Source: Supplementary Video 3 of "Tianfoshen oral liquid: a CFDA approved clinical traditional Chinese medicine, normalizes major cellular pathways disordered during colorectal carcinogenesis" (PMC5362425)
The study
The authors test TFS, a traditional Chinese medicine made from eight herbs, on human colorectal cancer cell lines and on xenografts in mice, and use network analysis to predict its targets.

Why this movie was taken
It is one of a set of time-lapse movies of cell lines cultured with or without TFS, made to follow cell growth. This one is most likely HT-29 human colorectal cancer cells without TFS, the control for a movie with 2.63 mg/ml TFS; another line or the treated condition cannot be excluded. Cells were in a 96-well plate in an IncuCyte ZOOM live imaging system at 37°C. Single panel, phase contrast, grey scale, no fluorescent marker. Methods give one scan per hour; the printed clock runs from day 0, 0:00 to day 2, 0:00. Field 2.40 x 1.80 mm; scale bar 500 µm.

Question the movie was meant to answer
How do the number, arrangement and appearance of the cells, and the area they cover, behave over 48 h in this condition?

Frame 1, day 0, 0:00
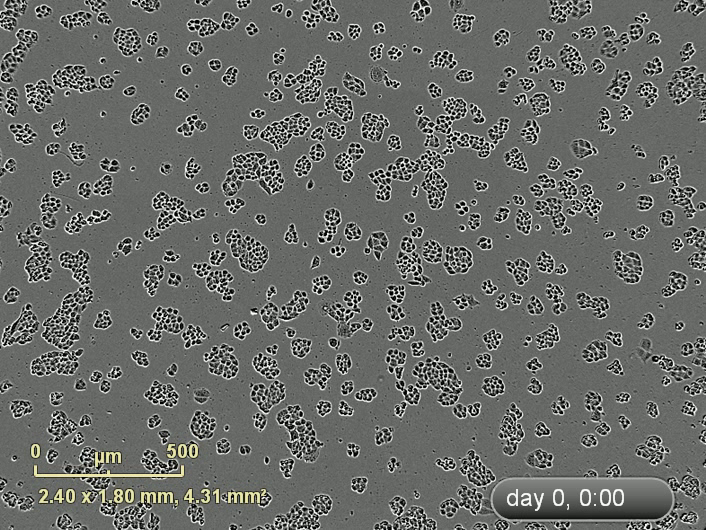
These are colon epithelial cells growing as adherent islands, most likely the human line NCM460 without TFS, the control for a movie at 10.5 mg/ml; neither line nor treatment is confirmed. NCM460 comes from normal adult colon mucosa and is not tumorigenic, unlike the carcinoma lines in the study (PMC6992008), so it would serve to ask whether TFS spares non-cancer cells. In such epithelial lines, E-cadherin junctions usually hold neighbours together while integrins anchor them to the plastic, so islands widen as daughters stay attached to their siblings. The experiment asks whether the cells keep dividing, spreading and merging over 48 h; a toxic extract would be expected to slow this or detach cells.

At the start, the population is well seeded but far from confluent: cells occupy roughly 30% of the surface, leaving ample room to expand. Almost all sit in islands of a few to several dozen cells, with few singles, so cell–cell adhesion already dominates. The clusters could come from divisions since plating, incomplete dissociation or aggregation; one frame cannot separate these. Most cells are small, compact and bright-edged, suggesting that they are still rather rounded and only partly spread. A few islands contain flatter, angular cells with pointed margins, which have gripped the substrate more fully. Little debris lies between islands, so there is no sign of widespread death.

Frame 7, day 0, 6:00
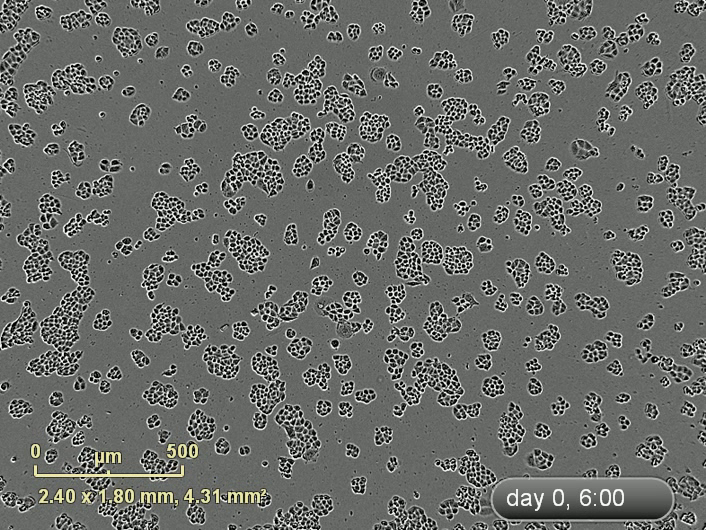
The cells are tightening and joining their islands more than they are colonising new surface. Most islands hold their positions over six hours, so their anchorage is firm and there is little migration across the bare plastic. Near the centre, loosely joined clumps round up into single islands with smoother outlines, and a few close neighbours come into contact. E-cadherin junctions coupled to contractile actin probably drive this, since pulling cells together shortens the island's free edge.

A central island of flat, angular cells becomes more compact, and a few thin, spread cells elsewhere also draw in. Spreading is therefore not a one-way process here. Rounding before mitosis could contribute, but divisions are hard to follow among small, tightly packed cells imaged once an hour.

Covered area and the number of resolvable cell bodies both rise by roughly a tenth. A one-day doubling time would predict about a fifth more cells by now, so growth may still be picking up. Neither detachment nor debris increases noticeably, so no widespread toxicity is evident, although this does not settle the treatment.

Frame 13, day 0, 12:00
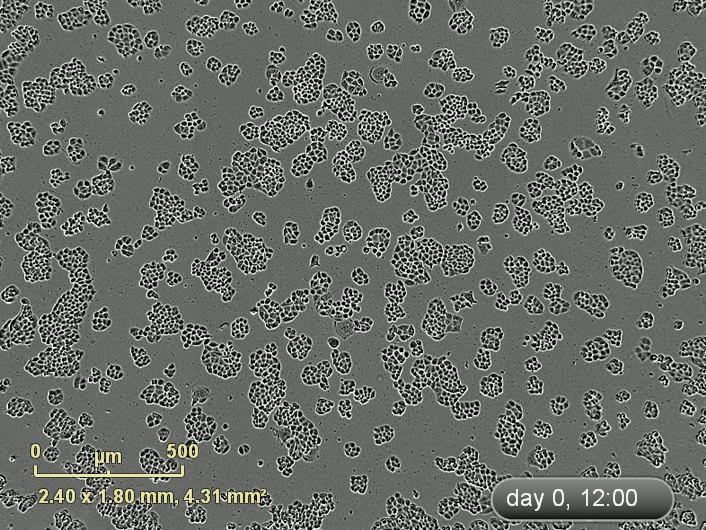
The islands now grow mainly by widening in place and fusing where their margins meet. Near the centre, three neighbouring islands become one continuous sheet: they touch within the first hours, then the gaps and notches between them fill and a pointed margin below is drawn in. Just above, two small clumps join into one elongated island. New E-cadherin contacts probably zip the edges together, and actomyosin tension then smooths the shared outline.

Division inside the islands is the likeliest source of the added tissue, since few free cells are available to join. Most mitoses are lost among compact cells, but an isolated island of broad, flat cells on the right shows probable ones: at 10:00 one flat cell rounds up with a bright rim, an hour later two smaller cells lie in its place, and by 12:00 another has rounded. Covered area grows by about a fifth, matched by a similar gain in resolvable cell bodies.

One compact island keeps a thin, flat cell at its edge, so marginal cells can still spread while their neighbours stay tightly packed. Small islands persist almost in place, and no wave of detachment appears. This fits healthy control growth but does not exclude a mild treatment effect.

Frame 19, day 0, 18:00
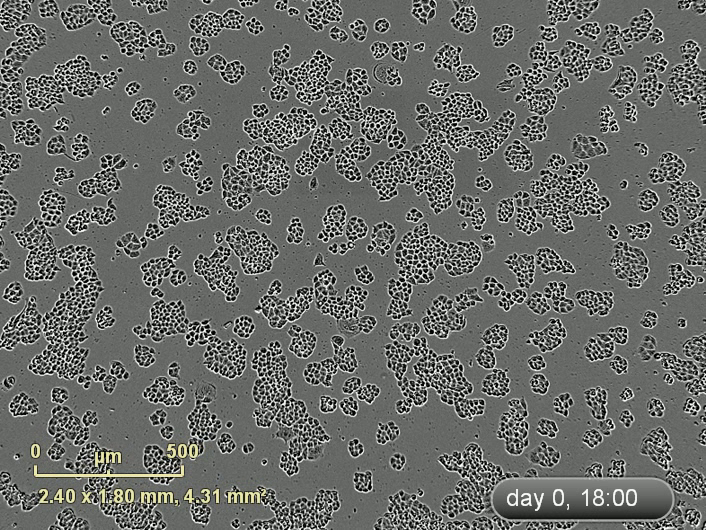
The islands keep enlarging in place, and more of their growth now goes into filling notches and bridging to neighbours. In the branched island above the centre, the cleft between its two lower lobes largely fills over several hours, leaving a broader sheet with a shorter free edge. Just below, the central sheet links to the column of cells beneath it, and the loose cluster to its right becomes fuller. Division probably supplies the extra cells: in the flat-celled island on the right, the cell that had rounded at 12:00 is replaced an hour later by a close pair. New cadherin contacts and tension along the edge would hold and smooth the joined margins.

The thin cell flanking one compact island largely draws in, and a small angular island beside it elongates until the two touch. Flattening at margins is therefore reversible, although a few very thin cells elsewhere stay spread.

Covered area again rises by about a fifth, with wide bare spaces remaining. No widespread rounding, loss or debris appears, so net growth continues; the treatment still cannot be inferred from this movie alone.

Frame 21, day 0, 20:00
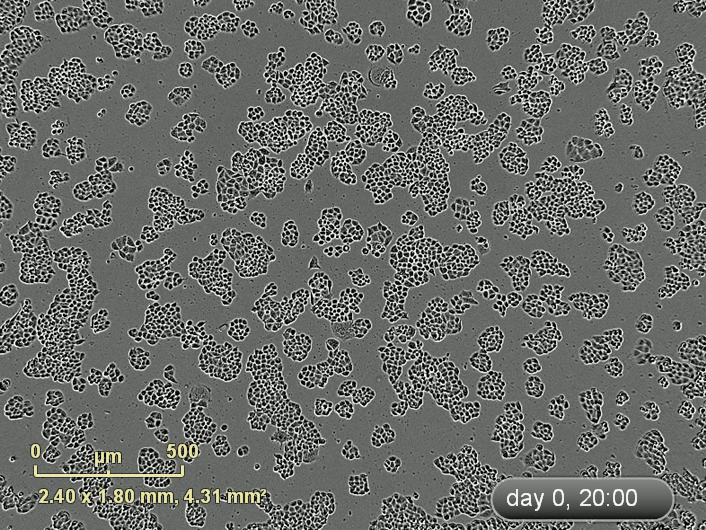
The islands mostly hold their arrangement over these two hours, and the visible activity is reshaping at their margins rather than a clear gain in covered area. The whole field shifts slightly together, which is stage movement and not migration. The central sheet stays joined to its right-hand lobe and to the column below, so these contacts are stable for hours, as expected if cadherin junctions have matured there.

The clearest change is in the small island just left of the central sheet: its rounded outer cells flatten and draw out into points over the two hours. This probably reflects actin-driven protrusion and new integrin adhesions, and it shows again that compaction is reversible.

Two hours is under a tenth of a one-day doubling time, so little net growth would be expected even in healthy cells. No wave of rounding or detachment appears.

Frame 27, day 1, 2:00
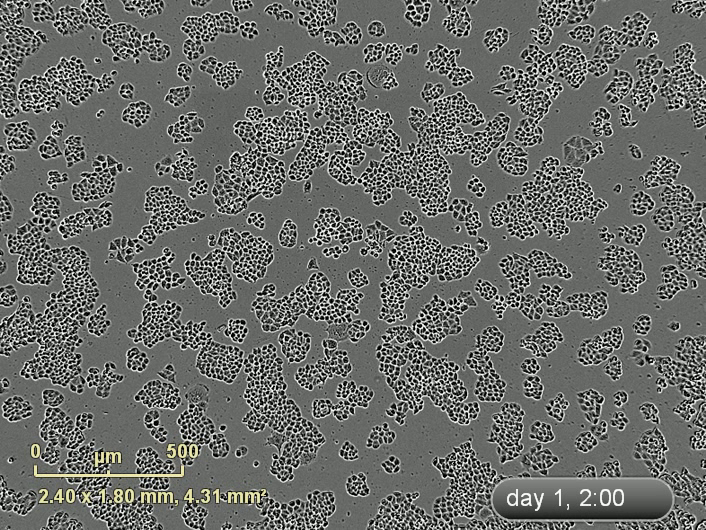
The islands are now knitting into larger sheets, because growth in place has narrowed the gaps enough for margins to touch. Above the centre, the separate lobes close most of the clefts between them over these six hours, and the hook-shaped island in their middle comes up against the large sheet to its right. Below and left of the central sheet, three loosely linked clumps fill in to form one continuous island. New cadherin contacts would then hold the edges together.

The flat-celled island on the right again shows what feeds this growth. Around 23:00 two of its marginal cells round up, over the next two hours each gives way to a close pair, and by day 1, 2:00 the pairs are flattening. Rounding, splitting and respreading within a few hours is what mitosis would produce.

The small angular island beside the central sheet stays flat and pointed, bridging toward its neighbours, so its spreading lasts for hours and is not a brief fluctuation. The short row of rounded cells beneath the neighbouring island stays apart.

Covered area rises by roughly 15%, with broad bare spaces remaining, and resolvable cell bodies increase about as much. No general rounding or detachment appears, which still fits control growth without proving it.

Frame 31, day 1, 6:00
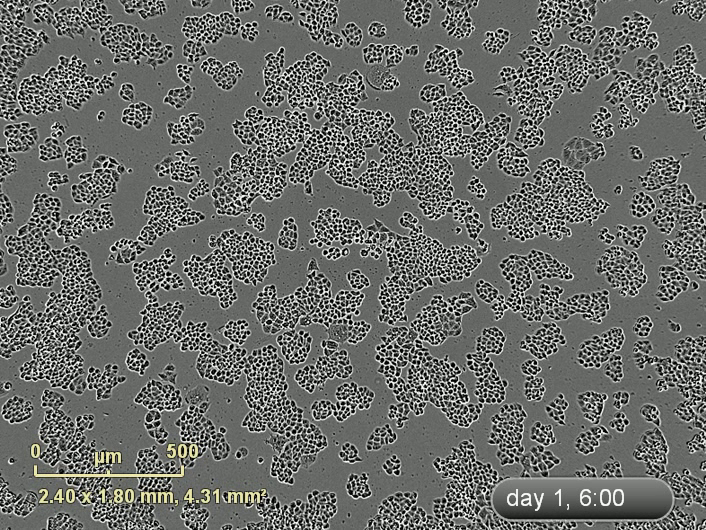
The islands are consolidating into a connected network as their margins meet, with some flat edge cells reaching across the last gaps. Above the centre, the hook-shaped island and the lobe to its left close most of the cleft between them over these four hours, while a small pocket on the hook's right stays open. New cadherin contacts probably secure these joins, with division inside the islands the likeliest source of pressure on their edges.

The flat, angular island beside the central sheet now stretches pointed cells along the sheet's upper edge and joins it, which supports the earlier reading of bridging. Its lower cells look rounder, so spreading is local to one side. Below, an isolated triangular cell barely moves, but the neighbouring island advances and contacts it. The row of rounded cells nearby remains separate, so capture is not automatic.

Covered area rises only slightly, and no general detachment appears; this still fits control growth without proving it.

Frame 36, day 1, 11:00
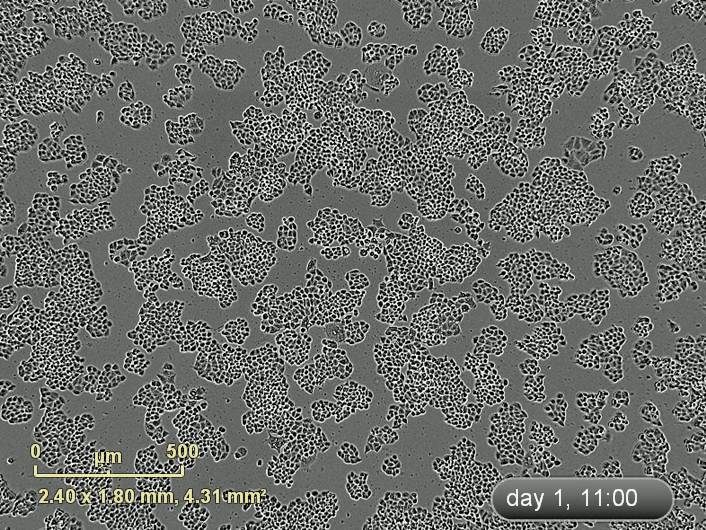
The islands are filling the clefts left by earlier mergers, so the tissue becomes more continuous while its outer margins creep onto bare plastic. Above the centre, the pocket to the right of the hook-shaped island largely closes over these five hours, leaving one broad sheet. Below, a small rounded clump comes against the large lobed island, and a few cells beneath join the neighbouring clump. Near the right margin, adjacent islands also become one. Division probably supplies the cells, while new cadherin contacts and edge tension would close and secure the joins.

The flat bridging cell on the central sheet changes shape repeatedly and ends smaller, yet the link holds; its protrusions are dynamic even though the contact persists. The slit within the sheet below stays open, so gap closure is uneven.

Covered area gains about four percentage points, close to one per hour as in the first day, and the large right-hand island widens by about 6%. Cell bodies increase in step, so packing has not tightened enough to hide much growth. No general rounding or detachment appears.

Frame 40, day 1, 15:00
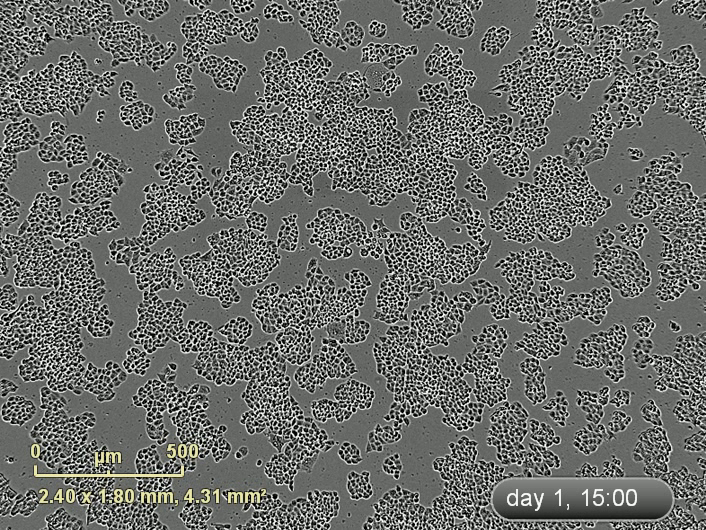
A burst of probable divisions runs through the island of broad, flat cells beside the large right-hand island. By 13:00 one flat cell has narrowed and gained a bright rim, and by 14:00 two small cells replace it; another rounds where the two islands meet and gives a pair by 15:00, when further cells are rounding. This island looks drawn in because its cells are entering mitosis, so their flat shape does not mean that they have stopped dividing.

The sheets are also sealing internal gaps. The slit in the large sheet below and right of centre narrows steadily and is essentially closed within four hours. Crowding by dividing cells, edge protrusion and actomyosin tension around the opening could all contribute; they cannot be separated here. Flat, angular cells also spread into the gap between the central sheet and the island below it, bringing the margins closer.

Elsewhere, two unusually broad, thin cells among compact neighbours keep their shape. They may be polyploid or senescent-like, but phase contrast cannot establish this.

Covered area gains about six percentage points, yet bare lanes remain. No general rounding or detachment appears, so the cultures stay well anchored, whatever the treatment.

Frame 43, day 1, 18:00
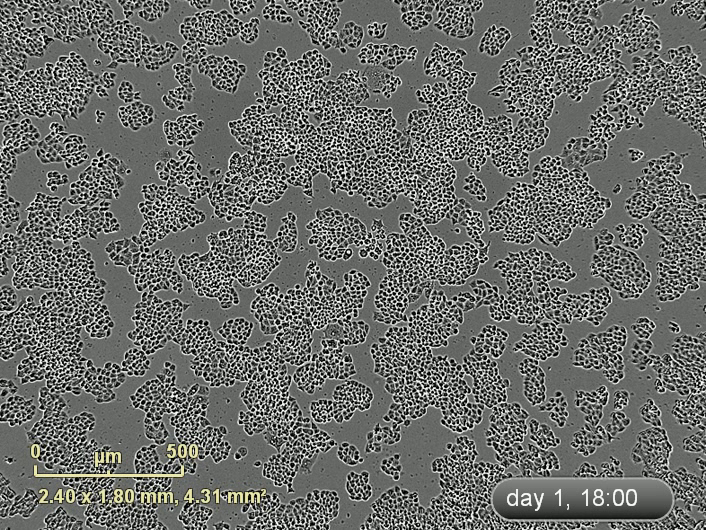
The flat-celled island beside the large right-hand island completes its burst of probable divisions. By 16:00 several of its cells are round or in close pairs, another pair appears at its upper edge by 17:00, and by 18:00 most are flattening back into a layer of more, smaller cells. Daughters therefore regain the flat shape of their parents and stay in the island.

The sheets also keep gaining short-range connections. The row of rounded cells beneath the rounded central island, separate until now, becomes continuous with it. Left of centre, the small clump above a broad island merges with it. Beside the lower-right edge of the large upper sheet, cells in a loose column flatten and spread until they meet that sheet. Actin-driven protrusion and crowding by daughters could both close these gaps, with cadherin junctions then holding them shut.

The flat cells between the central sheet and the island below keep changing shape, but a small pocket remains open. The pointed cells bridging toward the central sheet draw in again. The broad, thin cells persist among compact neighbours.

Covered area rises by nearly three percentage points in three hours, so expansion continues at much the same pace, and no general detachment appears.

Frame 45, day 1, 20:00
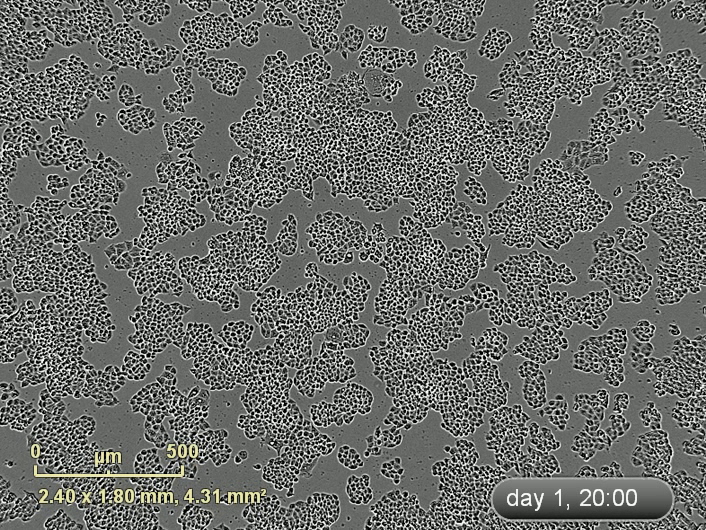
The islands keep their arrangement over these two hours, and most activity is local reshaping at their margins. At the top of the island below the rounded central one, a small knob of cells stays attached while its neck thins to a narrow link. Cadherin contacts probably still hold the knob while its cells pull or shift around them, so attachment and rearrangement coexist.

At the lower edge of the rounded central island, one cell stays rounded with a bright interior. It has looked like this since about 7:00 on day 0, first at the end of the separate row and now in the joined island, growing larger without dividing or detaching. More than a day and a half rules out ordinary mitotic rounding. A large vacuole or fluid-filled lumen would give such a bright, off-centre interior; an arrested or dying cell is also possible. A neighbouring round cell is similarly long-lived.

The flat cells between the central sheet and the island below keep shifting without fully sealing their pocket, and the broad, thin cells persist. Covered area grows by two to three percentage points, in line with earlier hours. No widespread rounding or detachment appears, so adhesion remains intact, whichever treatment this is.

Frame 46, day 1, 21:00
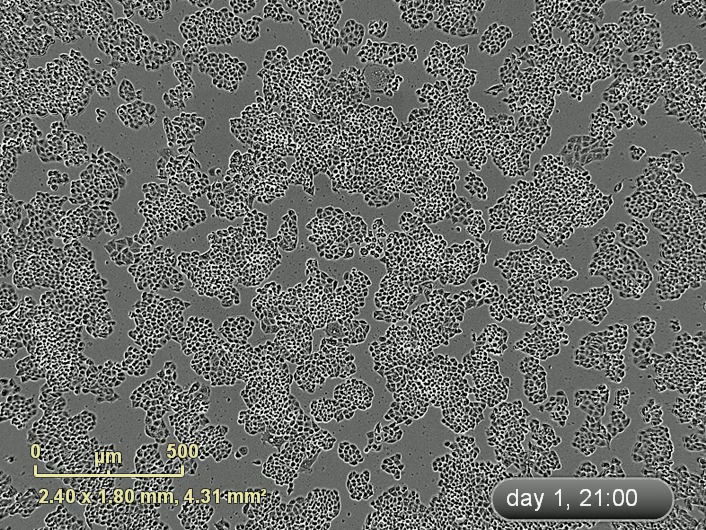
The islands keep their layout over this hour while marginal cells continue to rearrange. The small knob on top of the island below the rounded central one settles back onto its parent: its narrow neck is now a broader column of cells. The earlier thinning was therefore a reversible stretch and not the start of detachment. Persisting cadherin contacts with contractile actin probably pulled the cells together again, though cells moving into the neck would look the same.

The bright-centred round cell at the edge of the rounded central island is unchanged, its interior still bright and off-centre. It neither divides nor lets go, which favours a vacuolated or arrested cell over one in mitosis; one such cell says nothing about treatment.

Between the central sheet and the island below, the pocket looks slightly more open as its flat cells change shape, so closure there still fluctuates. The broad, thin cells persist. Covered area does not measurably change, and no general rounding or detachment appears.

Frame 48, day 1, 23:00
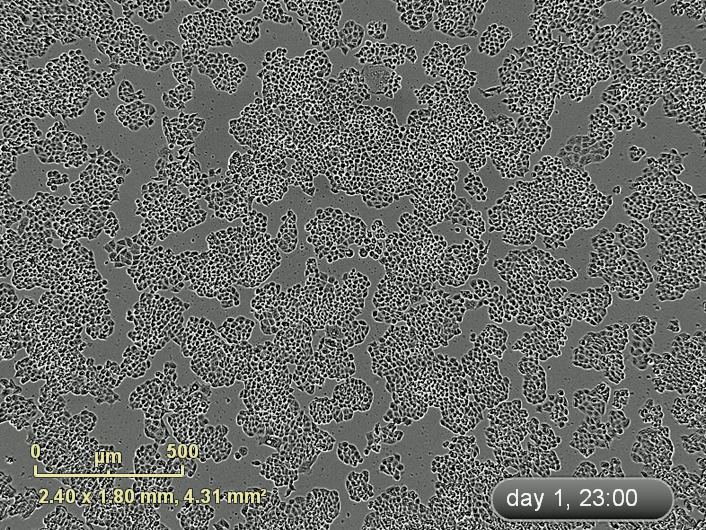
The islands hold their arrangement over these two hours while their edge cells keep reshaping. Between the central sheet and the island below, the flat cells draw in as compact neighbours crowd around them, leaving a narrower pocket with a slit still visible. Its slight opening an hour earlier therefore did not last. Actin-driven protrusion, tension and crowding could each contribute.

At the tip of the large right-hand island, an elongated lone cell shortens into a small, rounded one beside the margin. It has probably withdrawn its protrusions and released some integrin adhesions. Pre-mitotic rounding or early death would look similar, and no daughters are visible.

The knob below the rounded central island stays attached, and the bright-centred round cell and its neighbours persist along that island's lower edge without dividing. The broad, thin cells also remain. Covered area keeps creeping up by about one percentage point per hour when averaged over several hours, and cell bodies increase with it, while bare lanes persist. No general detachment appears, so anchorage and growth both hold late in the recording, whichever treatment this is.

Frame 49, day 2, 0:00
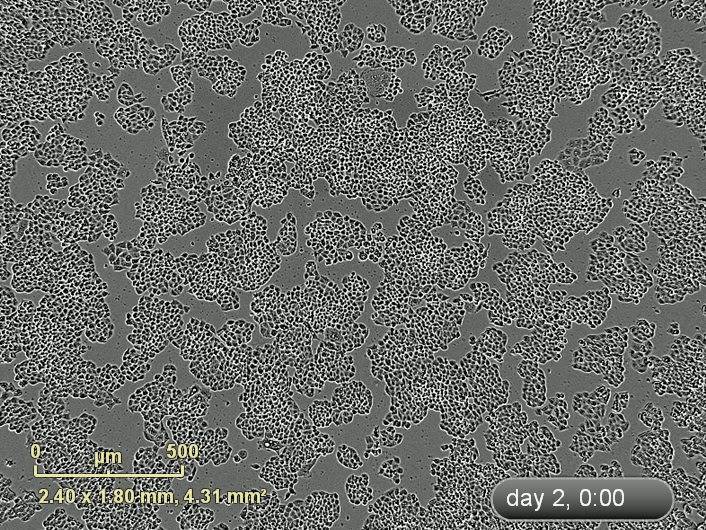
The islands end the recording still anchored and connected, with only their edge cells visibly reshaping in this last hour. Beside the large upper sheet, elongated cells reach farther across the narrow bare lane toward its margin, probably through actin-driven protrusion; contact is not certain. A thin process also extends from the lower edge of the large right-hand island. At that island's tip, the lone cell that had rounded up becomes angular again without dividing, so its withdrawal was probably reversible, and early death now looks less likely.

The broad, thin cells persist, as do the rounded cells below the central island. Over 48 hours, separate clusters have become a network covering roughly three-quarters of the surface, about two and a half times the starting cover. The number of resolvable cell bodies rises by a similar factor, with only slightly tighter packing, so division and not spreading supplies most of the growth. That gives an average doubling time of about a day and a half, with shorter doubling in the first day than in the second. Sustained expansion without widespread detachment fits untreated controls, but cannot establish the treatment by itself.

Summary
These cells, most likely the normal-mucosa colon line NCM460 without TFS, behave as a cohesive epithelium: neighbours stay attached, anchor to the plastic, and expand as islands with little migration. At 0:00 many separate islands cover roughly 30% of the surface. By 12:00 to 18:00 loose clumps have become compact, smooth-edged islands, and close neighbours have fused. From day 1, 2:00 to 15:00 clefts and internal slits close, making broad sheets. By day 2, 0:00 a network covers roughly three-quarters of the surface, with bare lanes remaining.

Division supplies most of the added tissue: resolvable cell bodies increase about as much as area, and few free cells are available to join. Most mitoses are lost in compact islands, but in one flat-celled island cells round up, are replaced by pairs and flatten again (day 0, 10:00 to 13:00 and 23:00; day 1, 13:00 to 18:00). E-cadherin contacts and actomyosin tension probably join and smooth the margins, as known in other epithelia, but neither is labelled here. Edge cells spread and withdraw throughout, without general detachment.

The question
The movie answers the question well for this condition. Covered area rises by close to one percentage point per hour and reaches about 2.5 times its starting value in 48 h, without a late stall. Cell bodies, counted approximately, rise by a similar factor, an average doubling time near 34 h. Arrangement is clear: scattered islands become connected sheets. Most cells stay compact, with only slightly tighter packing, flat cells at some margins and no widespread rounding or loss.

The file's place in the series points to NCM460 without TFS. The next movie, probably NCM460 with 10.5 mg/ml TFS, shows the same kind of cells and similar growth. The pair placed as HT-29 looks different from these cells, and its second member is strongly inhibited with much debris. The identity therefore rests on file order and appearance, and the treated partner cannot be told from the control by its cells alone. If the order holds, TFS spares this non-tumorigenic line.

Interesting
1. Growth is nearly linear, not exponential: cell bodies double in about 27 h over the first day but about 46 h over the second. Crowding inside sheets may leave mainly edge cells dividing, or overlapping cells may be undercounted. The steady area gain is sure, the cause open. Test with a nuclear reporter and EdU mapped against distance from the margin.

2. One flat-celled island at the right stays flat for 48 h while gaining cells, from roughly eight to about twenty. Its daughters flatten again after each division, so these cells are not senescent; the flat state may be inherited within a clone. The divisions are fairly sure, heritability open. Test by isolating the clone and comparing E-cadherin, focal adhesions and DNA content with compact neighbours.

3. A round, bright-centred cell below the rounded central island persists from about 7:00 on day 0 to the end, enlarging without dividing or detaching. It may hold a vacuole or lumen, or be arrested. Persistence is fairly sure, identity open. Test with membrane, lysosome and mucin labels and a viability dye.

